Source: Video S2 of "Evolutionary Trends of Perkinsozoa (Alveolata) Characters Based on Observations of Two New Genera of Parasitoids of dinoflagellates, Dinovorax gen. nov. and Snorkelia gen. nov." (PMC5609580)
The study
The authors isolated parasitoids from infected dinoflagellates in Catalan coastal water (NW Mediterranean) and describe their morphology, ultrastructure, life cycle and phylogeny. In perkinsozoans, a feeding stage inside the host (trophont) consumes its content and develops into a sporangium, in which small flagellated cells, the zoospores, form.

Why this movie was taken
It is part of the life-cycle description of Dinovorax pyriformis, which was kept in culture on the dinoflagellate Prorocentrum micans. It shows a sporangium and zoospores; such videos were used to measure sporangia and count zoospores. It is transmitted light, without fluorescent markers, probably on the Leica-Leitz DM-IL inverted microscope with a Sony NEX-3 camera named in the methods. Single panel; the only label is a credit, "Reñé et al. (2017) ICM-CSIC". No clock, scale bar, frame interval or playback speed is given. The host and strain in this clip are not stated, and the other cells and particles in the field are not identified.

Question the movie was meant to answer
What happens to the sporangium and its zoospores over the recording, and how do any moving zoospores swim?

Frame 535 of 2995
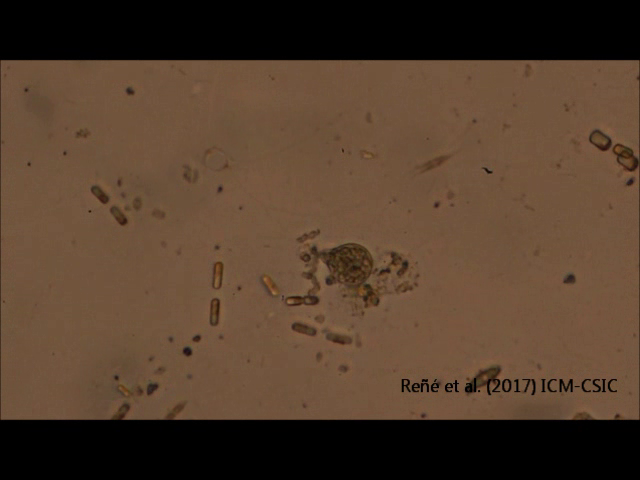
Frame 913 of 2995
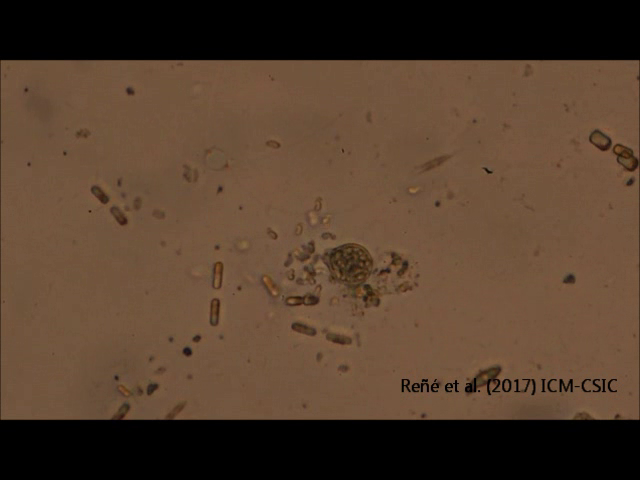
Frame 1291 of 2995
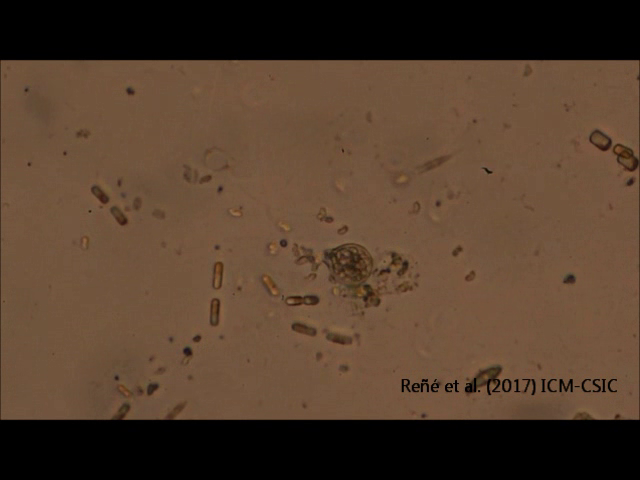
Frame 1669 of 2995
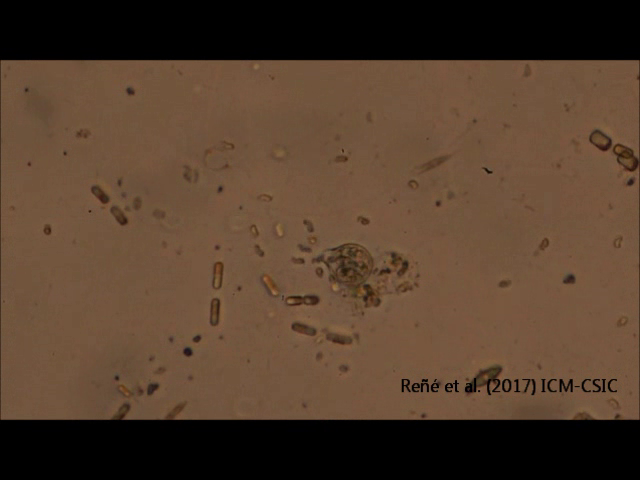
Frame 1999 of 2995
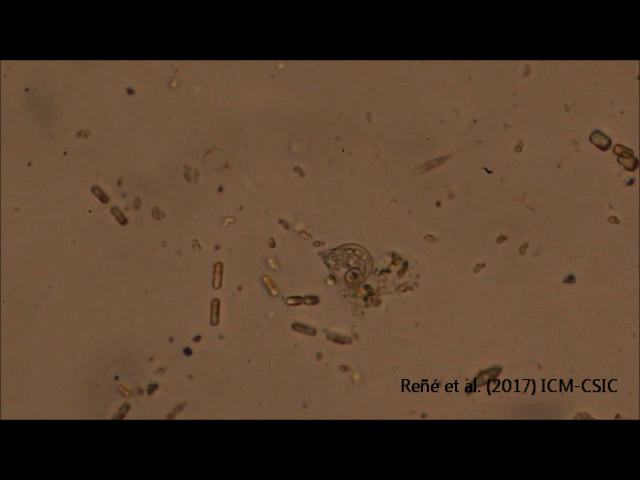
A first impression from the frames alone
A slow surface-crawling cell travels toward the sporangium and ends at its mouth. Seen: a small pale body beside the diatom-like pair (about frames 514-685) appears progressively nearer the sporangium (856, 913, 1113, 1369), at its lower wall (1626-2225) and at the lower lip (2567-2995). It covers very roughly one sporangium diameter in about 2000 frames, far slower than any zoospore, on a persistent path rather than a random one. Inference: it may be a gliding or amoeboid protist drawn to leaking contents or to emerging cells, a surface-bound zoospore, or a cell that reached the mouth by chance. A directed visitor to a discharging perkinsozoan sporangium is not explained by the background. Continuity of identity rests on sampled frames.

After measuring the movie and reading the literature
A slow crawling cell reaches the sporangium's mouth
In one movie, one small shape-changing cell, already crawling on a nearby diatom-like cell before release of the parasite's offspring was visible, creeps to the sporangium, slides along its wall and stops at the mouth, but this single path cannot show that it was attracted.

Stated first: whether this cell was attracted could not be tested. There is 1 path in 1 movie, no intact or repeat sporangium, and the other movie, imaged every 2 h, cannot show it.

The first reader saw a slow pale body move from a pair of diatom-like cells to the sporangium and end at its mouth. The pixels support this and show that the journey began earlier. In the first frames a thin, leaf-shaped cell lies against the lower diatom-like cell. It moves along and over it, comes out on the far side with a pointed tip, goes back over it and leaves at its right end near frame 351. It is there at frame 6, before release is visible, so it is not a zoospore of this sporangium. Its changing outline fits a flexible crawling protist, but no organelle that would name it is resolved.

From frame 366 to 970 it crosses open floor almost straight (33.5 px path, 32.7 px net), 5 degrees off the sporangium's centre, at 0.056 px per frame. Thirteen zoospore tracks have a median step speed of 0.78 and net speed of 0.415 px per frame. It lingers near host debris, follows the lower wall past a fixed dark wedge, and rests at the lower lip from about frame 2660. Static objects do not drift. Against this reading, its early speed overlaps the slowest zoospore tracks, its size is close to a zoospore's, the track was seeded by hand, and continuity over the diatom is inferred.

The change from wandering (straightness 0.24) to a straight approach (0.98) hints at attraction. But it aimed at the body rather than the open mouth, slowed as it came near, and recrossed the diatom after release had begun. Turning its run through all headings, 16% strike the sporangium and 21% the sporangium or debris; a cell that keeps to surfaces then needs one of two directions to reach the lip. Amoebae show persistent paths without a stimulus (PMC11067954). Two other slow bodies in the field did not come. No feeding is seen. Mouth activity fell before the cell arrived, which speaks against obstruction.

The source paper mentions no visitor in the passages read, and Figures 1 and 2 and Table S1 show none. The nearest opened work is scavenging by a small flagellate (PMC11822879). What is left as new is one unidentified crawler at one discharging perkinsozoan sporangium. Filming many discharging and intact sporangia would test attraction.

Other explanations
1. Attraction to leaking contents or emerging zoospores (about 25%). For: wandering before (0.24) and straight approach after opening (0.98), rest at the lip. Against: 1 path; it went back over the diatom at 311-346, after cells had begun to emerge (about 229-259); it aimed at the body and 29 degrees off the mouth; it slowed by half on nearing; no capture of a zoospore is seen; 2 other slow bodies did not come. Cause untested.
2. Zoospore of this sporangium: contradicted by presence at frame 6, before release is visible.
3. Zoospore from another sporangium, settled on the surface (about 15%). For: similar area, early speed overlapping the slowest tracks. Against: shape changes, long crawling on surfaces, whereas the paper describes smooth swimming and small jumps.
4. Different bodies at successive places, or the fixed wall wedge (under 5%): contradicted by; residual doubt at the diatom crossings and 2046-2400.
5. Flow, drift or stage motion (under 5%): it reverses across the diatom while neighbours stay fixed.
6. Gliding diatom (under 5%): flexible outline argues against.

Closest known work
Nearest opened: PMC11822879 (passages): the small flagellate Orciraptor agilis feeds on dead algae, and scavenging by protists is reviewed. Same: a small protist may exploit damaged or dead algal cells. Different: freshwater, named species, feeding shown, no parasite sporangium. Left as new: only the sight of one unidentified crawler reaching the mouth of one discharging perkinsozoan sporangium.
PMC11067954 (passages): amoebae show persistent paths in all scenarios including no stimulus; 78% move toward a peptide in a gradient. Same: persistence occurs without attraction. Different: other, large species, many cells, controlled gradient.
PMC7003484 (passages): zooplankton eat zoospores of chytrid parasites of phytoplankton. Different: chytrids, planktonic grazers, no sporangium visit.
PMC8375308 (passages): new Perkinsea parasitoids; no visitor found by searching.
PMC5609580 (source, opened): silent.
Not opened: PMC12343117, PMC5583427, PMC3469839.

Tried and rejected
- Identity swap: closely spaced montages reject it for the main route, less firmly on the diatom and at 2046-2400.
- Fixed wall lobe: a separate dark wedge stays put while the bright body passes it.
- Other slow bodies as controls: 0 of 2 ended at the sporangium. Headings were not measured because contrast and focus are poor, so they are no attraction control.
- Obstruction of the exit: not shown; activity at the mouth fell before the body arrived.
- Blind, unseeded tracking: not achieved; a template tracker was written in a check but not used.
- Real speed: no clock or scale, so all speeds are in px per frame.

